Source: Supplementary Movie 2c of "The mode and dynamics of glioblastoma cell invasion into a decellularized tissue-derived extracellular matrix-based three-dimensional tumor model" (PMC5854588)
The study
The authors decellularize brain tumour tissue from glioblastoma patients, turn the remaining extracellular matrix into a hydrogel (pdECM, blended 10:1 by volume with collagen solution), embed tumorspheres of patient-derived glioblastoma cells in it, and film how cells leave the spheres and move through the matrix.

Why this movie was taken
It is one of a set of close-up movies (2a to 2f) following individual cells in the pdECM hydrogel, used to relate cell shape and protrusions to migration. The text mentions no inhibitor for this set. Single panel, greyscale transmitted light with no evident fluorescent marker; the fibrous background is presumably the hydrogel. 9 frames; the interval and total duration are not stated (invasion assays ran up to 72 h). The white bar is unlabelled; the related figure uses a 100 µm bar, so it may be 100 µm, but this is unsure. Which cell was meant to be followed is not marked.

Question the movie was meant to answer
How do individual cells change shape, extend or retract protrusions, and change position in this matrix over time?

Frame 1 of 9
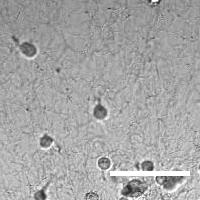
Patient-derived glioblastoma cells are dispersed as individuals through a fibrous hydrogel of decellularized tumour matrix mixed with collagen. In brain slices, glioblastoma cells pull on their surroundings at the leading edge, using myosin motors with integrins and CD44 as adhesive clutches (PMC11082118). Here, actin-driven protrusions probably grip the matrix in a similar way, and the soma and its bulky nucleus must follow through gaps that are already there or opened by proteases. The movie asks how protrusion, shape change and displacement are linked in each cell.

At this moment most isolated cells have compact, rounded bodies, roughly 17 µm across if the bar is 100 µm, and several are polarized by a single short process. The central cell tapers into a stub pointing away from the crowded cells below it. The uppermost intact cell has a narrow, knobbed process, and the cell at the lower left edge a longer, tapering one. Another has a small peak on one side and a thin process on the other. A smooth, round cell near the crowd looks least polarized, yet a thread about 12 µm long with a small dark tip already leaves its base, so it is probably not inert. The crowd itself may be the sphere's margin, but that is a guess. One frame cannot tell a leading process from a retracting tail, so direction of travel remains open.

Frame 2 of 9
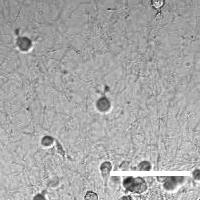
Two cells are now advancing behind their processes, which identifies those processes as leading rather than retracting tails. The central cell's body has moved roughly 11 µm (if the bar is 100 µm) toward its former stub, while the matrix around it shifted by only about 1 µm, so this is not stage drift. It has rounded up behind a thin stalk whose knobbed end lies further ahead, with a smaller knob to one side. The uppermost intact cell shows a similar, slightly smaller step, its process now reoriented. Probably the process tip grips matrix and myosin II pulls the soma and nucleus after it.

Extension and body movement are separable, though: the left-hand cell has turned its thin process into a thick, long one while its body barely moved and its opposite peak vanished, suggesting repolarization. The round cell near the crowd now tapers into the process it had only as a thread, pointing the other way from the central cell's; whether this process leads or trails is unclear. The lower-left edge cell has slipped back slightly and shows less of its process, though a faint, out-of-focus swelling just beyond the visible part means the process may have left the focal plane rather than shortened.

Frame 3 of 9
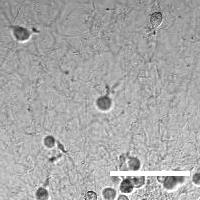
Body advance and protrusion remodelling now alternate between cells. The central cell has nearly stalled (about 2 µm if the bar is 100 µm), but a second, fainter arm now angles away from its knobbed stalk, making a clear fork. It may be testing two matrix paths before committing. The left-hand cell also barely moved: the thick part of its process has shrunk back, but a thin thread now runs on past the process's previous tip, so it is being remodelled rather than withdrawn. A second arm appears to leave near the same point.

Others are hauling their bodies forward. The upper-left cell has advanced about 13 µm and broadened between two opposed processes, perhaps as competing adhesions pull on it. The upper-right cell has moved about 20 µm along its process toward the crowd, so invasion here is not uniformly outward. The cell above the crowd has shifted about 12-14 µm toward its side protrusions, and the lower-left edge cell again shows a clear process and has moved slightly toward it.

The tapered cell has left its place; a round cell further along its process axis is probably the same one, which would make that process leading.

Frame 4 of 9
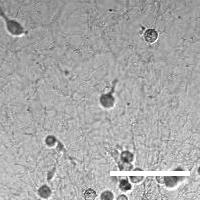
Protrusion conflicts seen earlier are being settled, and bodies follow the surviving process. The central cell has replaced its fork with one thicker process along the fork's right branch, and its body has resumed moving that way (about 5 µm if the bar is 100 µm). This supports path testing; the losing branch probably lacked a firm grip. In the upper-left cell the tug-of-war has tipped: one process is now a thick, tapering arm, the opposite one a stub, and the teardrop-shaped body has shifted about 11 µm toward the arm.

The upper-right cell has moved another 21 µm toward the crowd but is now round, with only a small side stub, as if it had consumed its leading process.

The left-hand cell's body stays put while its thin thread has become a long, beaded process. A spindle-shaped swelling lies between it and the lower-left cell; a faint strand runs from the left-hand cell's branch point to it, so it is probably the end of that cell's second arm, now reaching further, although it also lies close to the lower-left cell's former process. The cell above the crowd has shifted about 12 µm outward and now overlaps a paler cell behind it, which blurs whose processes are whose.

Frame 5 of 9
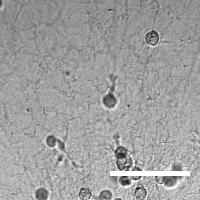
Committing to one branch does not end path testing. The central cell's process is longer and has split again at its tip, while its body has crept only about 3 µm (if the bar is 100 µm). It is probably probing a second choice point, with too little traction yet to pull the nucleus.

The upper-left cell shows the opposite outcome: its body has travelled at least 30 µm along its thick arm, almost out of view, the largest step so far. Its rear stub has gone with it, so releasing that opposing adhesion may have freed the body.

The upper-right cell has lost its side stub and stalled, consistent with locomotion needing an anchored protrusion. The left-hand cell remains still while lengthening its beaded process and adding a thin branch at its swelling.

The lower-left cell has slipped back about 5 µm without a visible process. The spindle is gone, and a small dark knob with a short tail now lies close to the left-hand cell's branch point, so that cell has probably drawn its second arm back. Above the crowd, a cell, probably the one followed before, now has an outward, knobbed process and still overlaps its paler neighbour.

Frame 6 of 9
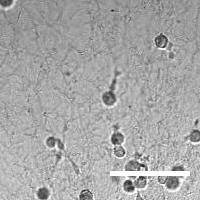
Regaining a protrusion restores movement. The upper-right cell, stalled while round, now has a beaded process, and its body has shifted about 10 µm beyond local matrix drift (if the bar is 100 µm). This fits its stall being a pause between protrusion cycles.

The central cell has not yet settled its second choice. Its process is longer but still ends in two spurs, a thick one angled to the right and a thin, faint one pointing onward, and its body has advanced only about 3 µm.

The cell above the crowd has advanced about 17 µm outward behind its knobbed process, and the paler cell that already overlapped its rear has come out of the crowd with it as a distinct round body. Because two bodies were there before this step, a fresh division is less likely than one cell following the other, perhaps along a loosened track.

The left-hand cell stays put despite elaborate branching, so protrusion alone does not ensure translocation. Its dark knob now trails a thin process and joins its swelling, which supports its being a branch. Fresh processes also reach outward from the crowd's margin, and another cell with two short processes has appeared at the right edge.

The upper-left body is back in view, suggesting a turn.

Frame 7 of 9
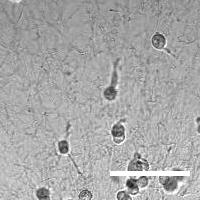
The left-hand cell finally cashes in its protrusions: its body has moved about 17 µm (if the bar is 100 µm) into the former swelling where its branches met. It keeps two opposed processes, while the short lower branch has almost disappeared. Its long stall was therefore a delay, not a failure to move. Probably the branches anchored first, then myosin II hauled the nucleus to the hub. Opposing pulls may now hold it there.

The central cell has settled its fork into one thick process. The new process runs through where the thin, onward spur was, while the thicker right-hand spur is gone, so the bulkier branch did not win. Its tip lies about 12 µm beyond the earlier furthest point and the body follows by about 7 µm, so extension still outruns body advance.

Above the crowd, the leading cell moves about 10 µm outward and its neighbour about 17-19 µm, closing in until they overlap, as expected if one follows the other.

The upper-right cell now has a thinner, straighter process, yet its body barely shifts beyond matrix drift, so that process is not yet pulling productively.

Only the rim of the upper-left cell remains in view, displaced along the field's edge away from its first run, which is compatible with a turn but does not prove one.

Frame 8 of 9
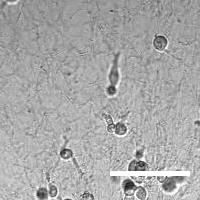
The central cell is finally moving its bulk into the process it committed to. Its contents now form a spindle-shaped swelling about 22 µm ahead of the old body centre (if the bar is 100 µm), joined by a narrow neck to a shrunken, round rear about 10 µm across. In glioma cells filmed in brain tissue, a swelling forms in the leading process ahead of the nucleus, and the cell body then passes forward through an hourglass shape (PMC5293275). Here the nucleus, the stiffest cargo, could be in the swelling, in the neck, or still in the dark rear, which is probably large enough to hold it; transmitted light cannot tell. The tip advanced only about 7 µm, so the body is now catching up.

The left-hand cell's tug-of-war has also tipped: its body moved about 10 µm toward the lower process, whose tip stayed in place like an anchor, while the opposite process shortened.

Above the crowd, the trailing neighbour appears to have squeezed alongside the leader, extending its own lobed process in a diverging direction. This weakens simple following along one track.

The upper-right cell barely moved despite its thin process. At the lower left, a second cell with an outward process has appeared, origin unseen.

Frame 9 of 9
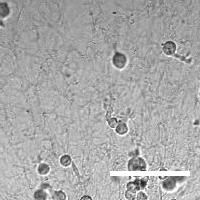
The central cell has completed its move: its shrunken rear and spindle-shaped swelling have merged into one round body about 21 µm beyond that swelling (if the bar is 100 µm), while the process tip gained only about 10 µm. Wherever the nucleus was before, it must have come forward with the rest. Probably the rear adhesions released and actomyosin contraction, with cortical tension, gathered the cell into a ball. Only a short process remains, ready to restart the cycle.

The upper-right cell has thickened and forked its thin process and moved about 8 µm toward it after allowing for local drift, so that process was an early probe rather than a failed one. The left-hand cell has lost its opposing process and moved about 8 µm toward the surviving lower one, as expected once counter-traction ends.

Above the crowd, both neighbours branch outward, but only the smaller body advances. A cell at the crowd's margin behind them also keeps a process pointing outward. At the lower left, a round body now lies about 30 µm out, near where the newly arrived cell's process had reached. It may be that cell translocated, but other bodies remain at the edge beside the original cell, so its identity is open. The upper-left cell's return supports its turning back.

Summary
These patient-derived glioblastoma cells invade in steps: a cell extends a process, tests the matrix, then brings its body along. The actin, adhesions and myosin II thought to drive this are inferred, since nothing is labelled. No interval is stated, so times are frame numbers, and distances assume a 100 µm bar.

The central cell shows the cycle best. It stepped forward by frame 2, then slowed while its process forked. The first fork (frame 3) gave way to one branch by frame 4; the second, seen at frames 5 and 6, became one long, thick process by frame 7. Its bulk then entered that process as a swelling (frame 8) and regrouped into a round body (frame 9). Of about 70 µm net displacement, roughly 43 µm came after frame 7.

The left-hand cell branched while nearly still through frame 6, then moved into its branch hub by frame 7 and on toward its surviving process. The upper-right cell approached the crowd, stalled while round at frame 5, then grew a new process and turned sideways.

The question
The movie answers this partly. Cells alternate between a rounded body with one or few processes and brief elongation; processes lengthen, fork, lose branches and shorten, and the body usually follows a survivor later. Frames 3 to 9 show this for the central cell, frames 5 to 9 for the left-hand cell. Protrusion does not guarantee immediate movement: the left-hand cell waited for several frames, and the upper-right cell's process at frame 7 preceded progress only by frame 9. Directions vary between cells. Speeds cannot be given without the interval, and sparse frames, overlap, focus and cells leaving view make some identities uncertain, especially at the lower left. Force mechanisms and matrix specificity remain untested.

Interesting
First, bulk may enter the process before the rear follows. The central cell's swelling, neck and shrunken rear at frame 8, and the left-hand cell's move into its former swelling, resemble the saltatory movement of migrating neurons, where a swelling of the leading process precedes somal translocation (PMC7490296), and a similar sequence described for glioma cells in brain tissue (PMC5293275). I am fairly sure of the shape sequence, but unsure where the nucleus was and whether a matrix gap made the neck. Labelling nuclei and myosin II, then inhibiting myosin II or varying pore size, would test it.

Second, branch choice may steer. The central cell lost one branch after each fork and its body followed the survivor. At the second fork the survivor ran along the thinner spur, so bulk did not predict the winner. Two choices in one cell give moderate to low confidence. Imaging adhesions and fibre displacement at both tips, or blocking integrins or CD44, would show whether grip predicts survival.

Third, two cells above the crowd left it together and stayed touching from frame 6 to 9 while extending separate processes. They already overlapped at frame 5, so division during the exit is less likely. They could share a loosened track, adhere to each other, or be daughters of an earlier division; confidence is low. Lineage labels, faster imaging, cadherin disruption and protease inhibition would separate these.

